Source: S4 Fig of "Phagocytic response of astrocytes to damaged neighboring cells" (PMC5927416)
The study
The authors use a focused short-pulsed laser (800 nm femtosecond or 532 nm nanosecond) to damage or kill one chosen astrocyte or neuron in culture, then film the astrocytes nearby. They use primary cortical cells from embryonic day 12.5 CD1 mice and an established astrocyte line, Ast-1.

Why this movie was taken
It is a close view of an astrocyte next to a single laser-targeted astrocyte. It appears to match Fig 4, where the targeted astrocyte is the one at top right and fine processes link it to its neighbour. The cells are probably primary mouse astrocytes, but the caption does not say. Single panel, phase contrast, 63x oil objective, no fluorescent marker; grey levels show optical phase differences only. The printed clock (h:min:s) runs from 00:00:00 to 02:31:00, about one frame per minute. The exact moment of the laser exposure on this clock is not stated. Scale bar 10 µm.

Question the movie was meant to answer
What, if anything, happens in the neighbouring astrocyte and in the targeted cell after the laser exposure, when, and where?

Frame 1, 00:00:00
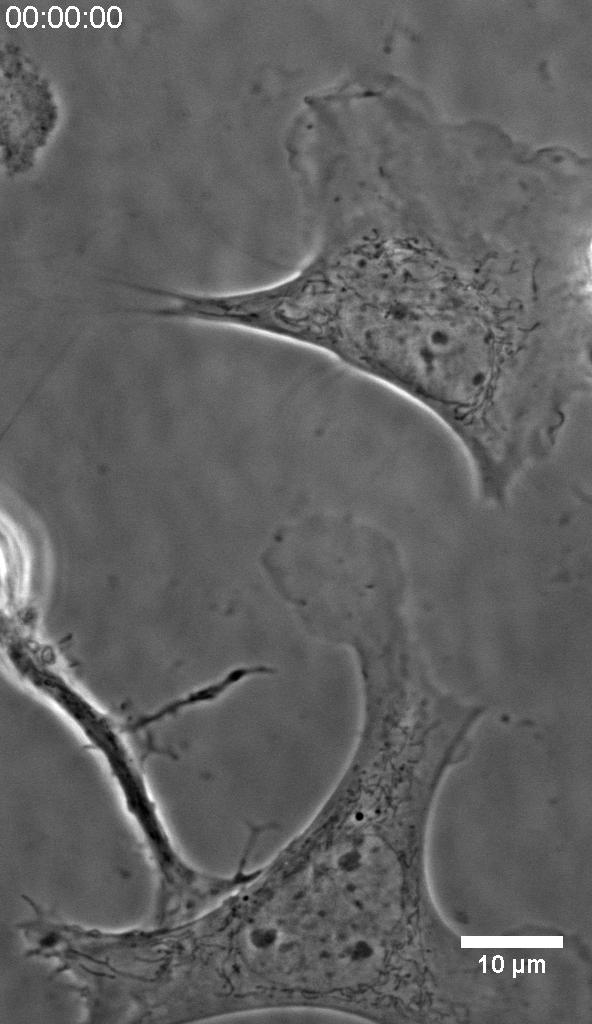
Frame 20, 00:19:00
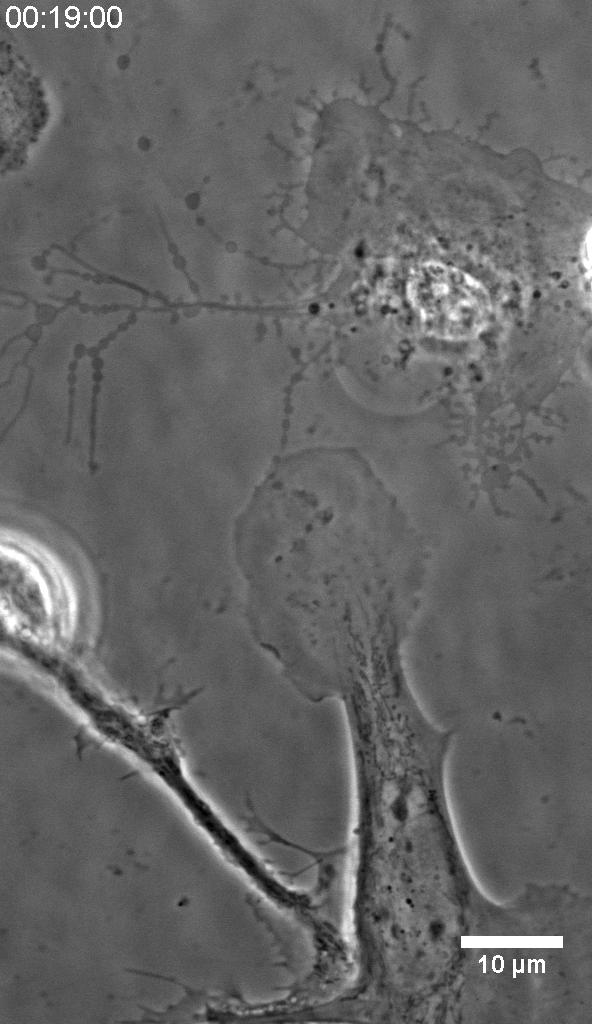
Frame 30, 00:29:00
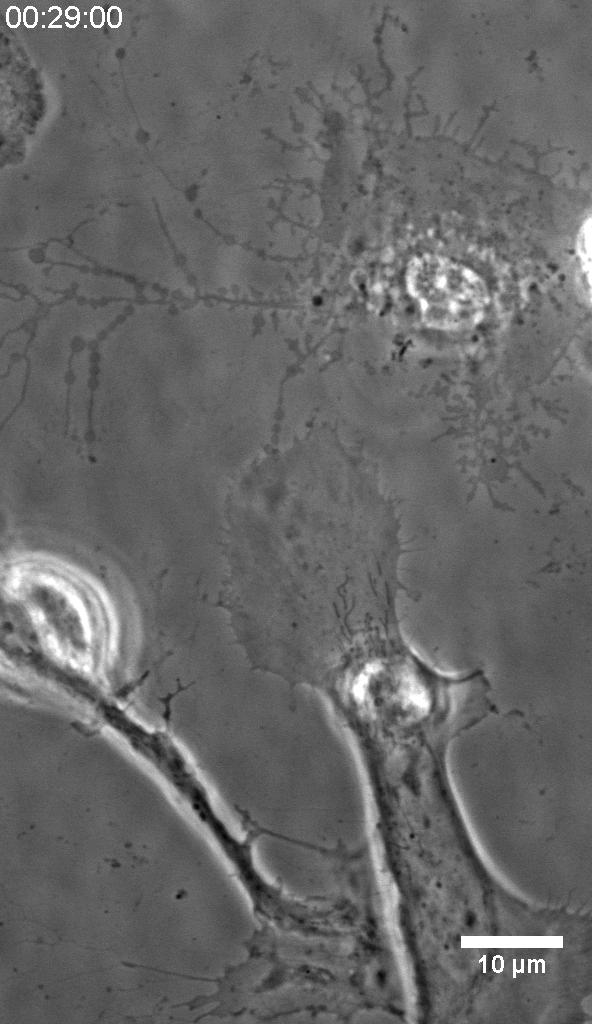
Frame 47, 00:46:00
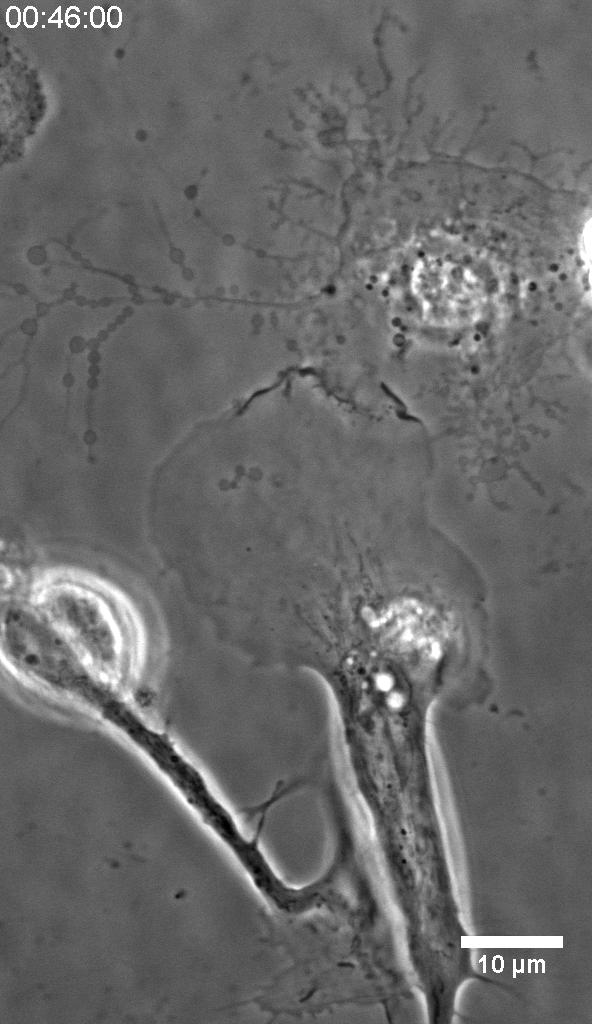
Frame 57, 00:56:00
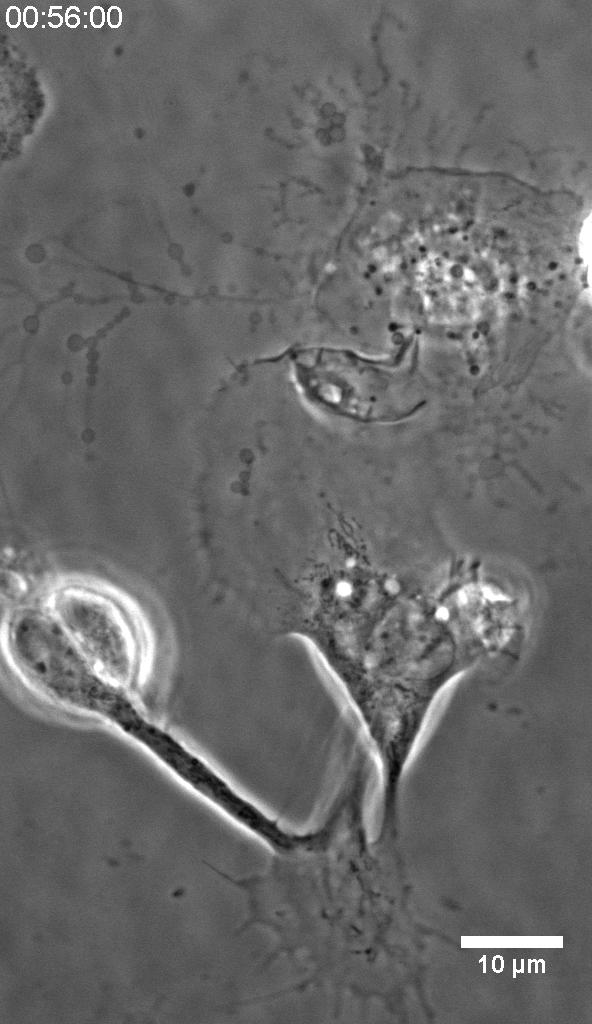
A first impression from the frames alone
A bystander's growth-cone-like side branch holds its length until the target dies, then collapses into its shaft. Seen: the branch is about 15 µm long, by eye, at frame 1 and almost as long at frame 5, one minute after the target collapses. It is about 11 µm at frame 9 and about 9 µm at frame 13. By frames 18-22 it is a small web on a swollen shaft. The third cell is not the neighbour being watched, and the branch lies tens of µm from the corpse with no visible link to it. Known: ATP, glutamate or potassium from lysed cells can alter neurite motility. Inference: a diffusible injury signal may cause the collapse, so the bystander would respond sooner than the astrocyte, whose front speed did not change. Side branches also retract spontaneously, and only about three minutes precede the death.

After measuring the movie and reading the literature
Side branch is absorbed as its cell moves
In the one cell that could be examined, a thin side branch of a nearby neuron-like cell shortened from about 16 to 8 µm within ten minutes of a neighbour being killed, but its soma and shaft began moving at nearly the same time, and no untreated comparison exists to tell an injury response from ordinary branch turnover.

The test that matters most cannot be run. There is one branch on one cell, four frames before death, and no sham exposure, so cause is untested.

A third, neuron-like cell lies at the left. A dark side branch on its shaft points into open ground between the responding astrocyte and the target. The first reader proposed that it held its length until the target died, then collapsed, perhaps because of a released signal.

The shortening is real. The target is intact at frame 4 and collapsed at frame 5. Traced with its tip filopodium, the branch stays near 16 µm through frame 6, then falls to 12.3 µm at frame 9 and 7.8 µm at frame 14. A two-line fit puts the bend near frame 6-7, but for the full length the allowed range begins before death. Tip position alone cannot date it. Background drift is too small to matter.

The branch does not change alone. Soma and mid-shaft are nearly still in frames 1-4; the soma then moves at about 0.4 µm/min and the mid-shaft at 0.75. Between frames 4 and 14 the base advances about 2.5 µm and the tip pulls back about 5.9 µm. The branch kinks and sinks into a thickening shaft, while thin protrusions persist there. One measurement goes against a simple sweep: near the root the shaft first moved away from the branch, frames 4-7.

The far end of the shaft touches the responding astrocyte. That astrocyte's rear edge was moving before death and sped up afterwards in three of four rows; the fourth did not. Pulling through this contact is possible but inferred.

I favour ordinary turnover of a side branch in a moving cell, at about 60%. Side branches on migrating cortical interneurons last about 29 minutes on average without injury, so loss within 16 minutes needs no special cause. Against this, branch, soma and mid-shaft all change within minutes of the death, which leaves room for a direct signal (13%) or an effect through the astrocyte (20%). Killing one Ast-1 cell gives calcium transients in astrocytes at similar distances. In S5 one sister growth cone stays spread after its partner is cut, a different injury and only a weak counterexample.

No other movie holds the needed case. Fig 4 shows the branch before and its absence later, but the caption and passages read do not mention it. What is left as new is only the timing, in one cell.

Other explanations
1. A diffusible injury signal (ATP, glutamate or potassium) directly makes the branch retract: about 13%. For: onset within minutes; the tip is about 26 µm from the target's edge (edge point picked by eye); lysis of one Ast-1 cell gives largely apyrase-sensitive calcium transients in astrocytes 14-67 µm away; most shortening is tip retreat. Against: full length is flat at frames 5-6, protrusions persist, the whole cell moves, and 1 of 1 sister growth cone survives in S5. Untested: no blocker, no sham.

2. Indirect effect of the death through the astrocyte the shaft touches: about 20%. For: the astrocyte's rear edge speeds up after death in 3 of 4 rows measured (0.56 to 0.99, 0.31 to 0.59, 0.10 to 0.24 µm/min), the lower shaft at y=860 follows (0.26 to 0.61), and the branch kinks. Pulling on a bowed shaft would straighten it and could move the root away first, as seen. Against: the fourth row (y=760) does not speed up (0.05 to 0.04); the rear was moving before death; the lower shaft at y=875 gives a noisy -0.30 before death; no force was measured; most shortening is tip retreat.

3. Light or imaging stress: about 5%, no unexposed control.

4. Stage or focus artefact: about 2%. Drift is small and the branch stays sharp.

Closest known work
Nearest, opened: PMC7642122. Migrating mouse cortical interneurons extend and retract interstitial side branches, 1.18 per hour, lasting 28.8 min on average, and form leading-process swellings. Same: side branch on a process, similar time scale, swelling, embryonic mouse. Differs: identity confirmed, no killed neighbour. Left as new: only the timing, minutes after a nearby cell was killed, in 1 cell.

PMC9364045 (opened): laser lysis of one Ast-1 cell gives largely apyrase-sensitive calcium transients in astrocytes 14-67 µm away. Same: method and distance. Differs: astrocytes and calcium, no neurite retraction in the passages read.

PMC3705140 (opened): growth-cone collapse and neurite retraction in NG108-15 cells, described as integral to pathfinding. Differs: cell line, no killed neighbour in the passages read.

PMC3911915 (opened; only the abstract matched): some branches withdraw while others of the same tree grow.

PMC11790904 (not opened, abstract): leading-process extension raises membrane tension and triggers soma movement.

PMC5927416 (source, opened).

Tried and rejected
Stage drift as the cause: rejected. Automatic tip position for timing: failed, because faint filopodia and lamellae cross the threshold. First edge measure for the astrocyte jumped to the wrong edge; replaced by continuity tracking. Shaft sweep as the sole cause: rejected, since it accounts for about 30% of the axial shortening and the root first moves the other way. 'No visible link': true for the corpse, but the cell touches the responding astrocyte. Complete collapse: rejected, thin protrusions stay. A repeat in five other movies: none suitable.

